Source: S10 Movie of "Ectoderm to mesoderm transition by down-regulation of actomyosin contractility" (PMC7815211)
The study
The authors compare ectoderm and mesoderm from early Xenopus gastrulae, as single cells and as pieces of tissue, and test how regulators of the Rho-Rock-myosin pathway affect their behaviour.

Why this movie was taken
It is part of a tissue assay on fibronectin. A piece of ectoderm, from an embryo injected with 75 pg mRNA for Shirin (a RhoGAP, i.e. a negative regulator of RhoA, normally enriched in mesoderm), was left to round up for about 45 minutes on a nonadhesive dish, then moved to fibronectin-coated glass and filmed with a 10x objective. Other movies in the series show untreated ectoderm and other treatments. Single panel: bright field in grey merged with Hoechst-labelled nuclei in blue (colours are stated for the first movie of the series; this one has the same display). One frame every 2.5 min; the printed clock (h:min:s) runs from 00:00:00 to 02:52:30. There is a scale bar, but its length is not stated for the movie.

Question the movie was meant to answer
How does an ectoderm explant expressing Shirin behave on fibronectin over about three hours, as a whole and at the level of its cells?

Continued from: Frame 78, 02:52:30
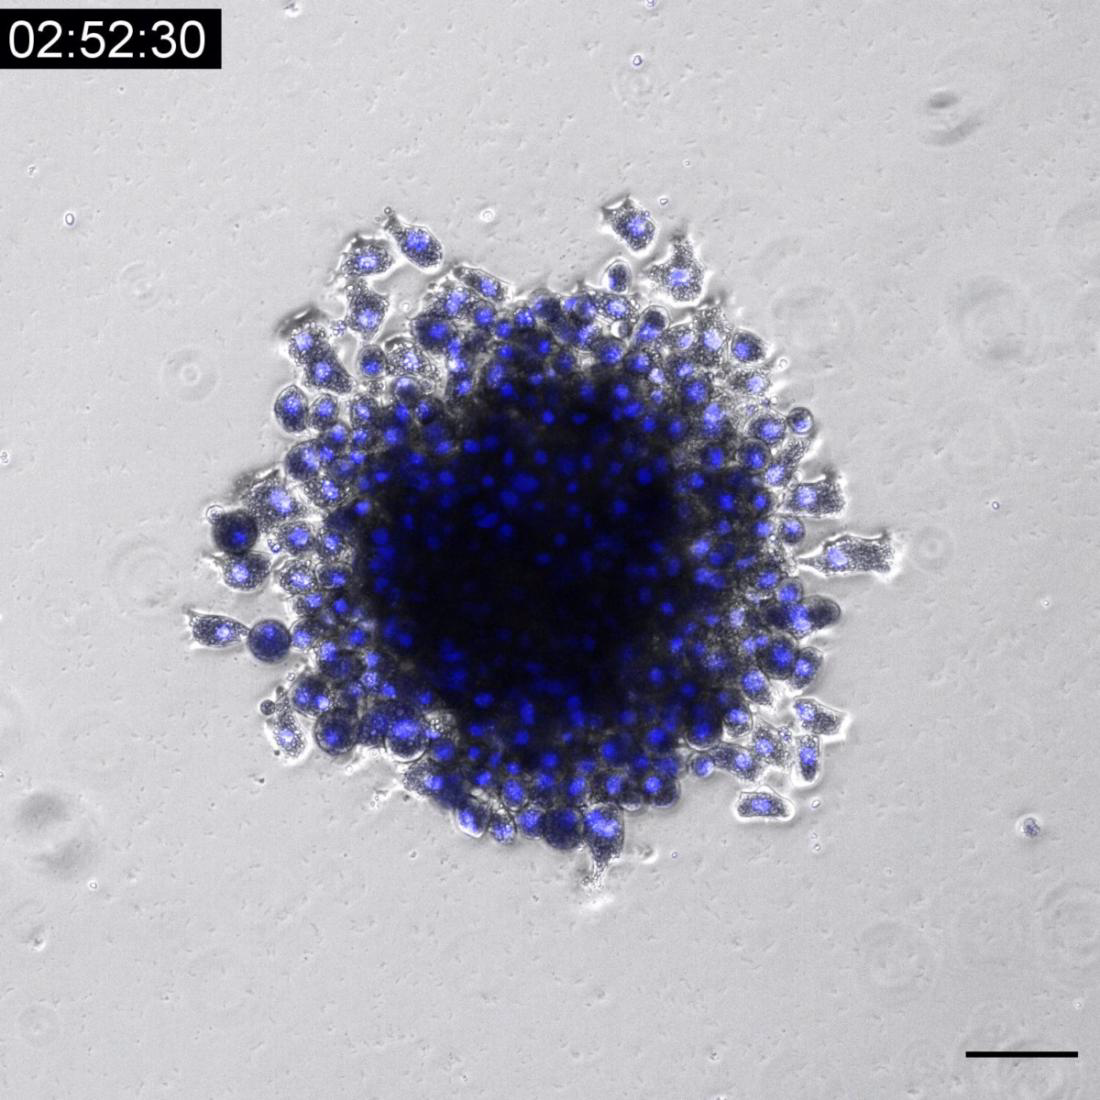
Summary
The explant's shape reflects a balance: cadherin adhesion and cortical tension hold the tissue together, while integrin grip and actin protrusion pull its rim outward. Shirin should weaken the RhoA-Rock-myosin side. The tissue began as a compact, opaque aggregate (00:00). By 00:22 rim cells gripped the fibronectin at a few sites, with straighter edges between them, yet the covered area hardly changed until about 00:45. By 01:07 most of the rim had joined in, each cell forming its own protrusion, and by 01:47 gaps had opened between neighbours. Some cells retracted and rounded up (about 00:47, and from about 01:50 to 02:05), while others were recruited late (about 02:17 to 02:27). From about 02:30 leading cells crawled outward with their nuclei, leaving bare substrate behind. By 02:52 the explant covered about 1.8 times its starting area: a loosened rim, with a few cells nearly or wholly separate, surrounded a still thick core whose darkest part had shrunk. Rim cells had probably overcome their contacts by traction, while the core stayed multilayered.

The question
The Shirin-expressing explant attaches, nearly doubles its area and loosens from its rim inward. Its marginal cells flatten, protrude and, late on, crawl outward individually; it neither spreads as one continuous sheet nor disperses completely, and the sphere-bearing margin hardly advances. The movie answers the descriptive question clearly: compare 00:00:00 (compact) with 01:07:30 (pointed rim), 01:47:30 (gaps between rim cells), 02:27:30 (separate spreading cells) and 02:52:30 (cells at or beyond the edge). Companion movies support a role for Shirin: untreated ectoderm rounds up and ends at its starting area, with only small protrusions late on. Ectoderm with Rock inhibited by Y27632 spreads about as far (2.1 times) and control mesoderm up to about twofold, but both mostly stay joined as a sheet. Separation of rim cells is thus not a simple consequence of spreading. The limits are one explant per condition, active RhoA, myosin and adhesion that are not visible, and interior cells hidden by yolk.

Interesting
1. Smooth, dark spheres persist beside well-spread neighbours, and two on the lagging flank move outward with spread cells without flattening. They could have received a different Shirin dose, come from another ectoderm layer, or be damaged. The difference is clear; its cause is uncertain. Test with a co-injected lineage tracer, layer-specific explants and a viability dye.

2. Spreading is reversible: some cells round up again, including one that had led the rim, while round cells start spreading late. Residual Rho activity may fluctuate, or grip may fail; mitotic rounding could contribute, although the one pair that looked like a division was two cells meeting. I am fairly sure of the cycling, not of its cause. Test with a RhoA biosensor, a myosin reporter, a Rock inhibitor and labelled histone to score mitosis.

3. Rim cells tend to part from side neighbours before losing their rear links, and one elongated cell stays tethered. Radial traction may load rear contacts enough to reinforce them, or side contacts may simply be weaker. Shirin may also loosen contacts in a way that Rock inhibition does not, since the Rock-inhibited rim stays mostly joined. Moderate confidence, because thin links may be unresolved at 10x. Test with high-resolution cadherin imaging, traction force microscopy and laser cutting of the tethers.

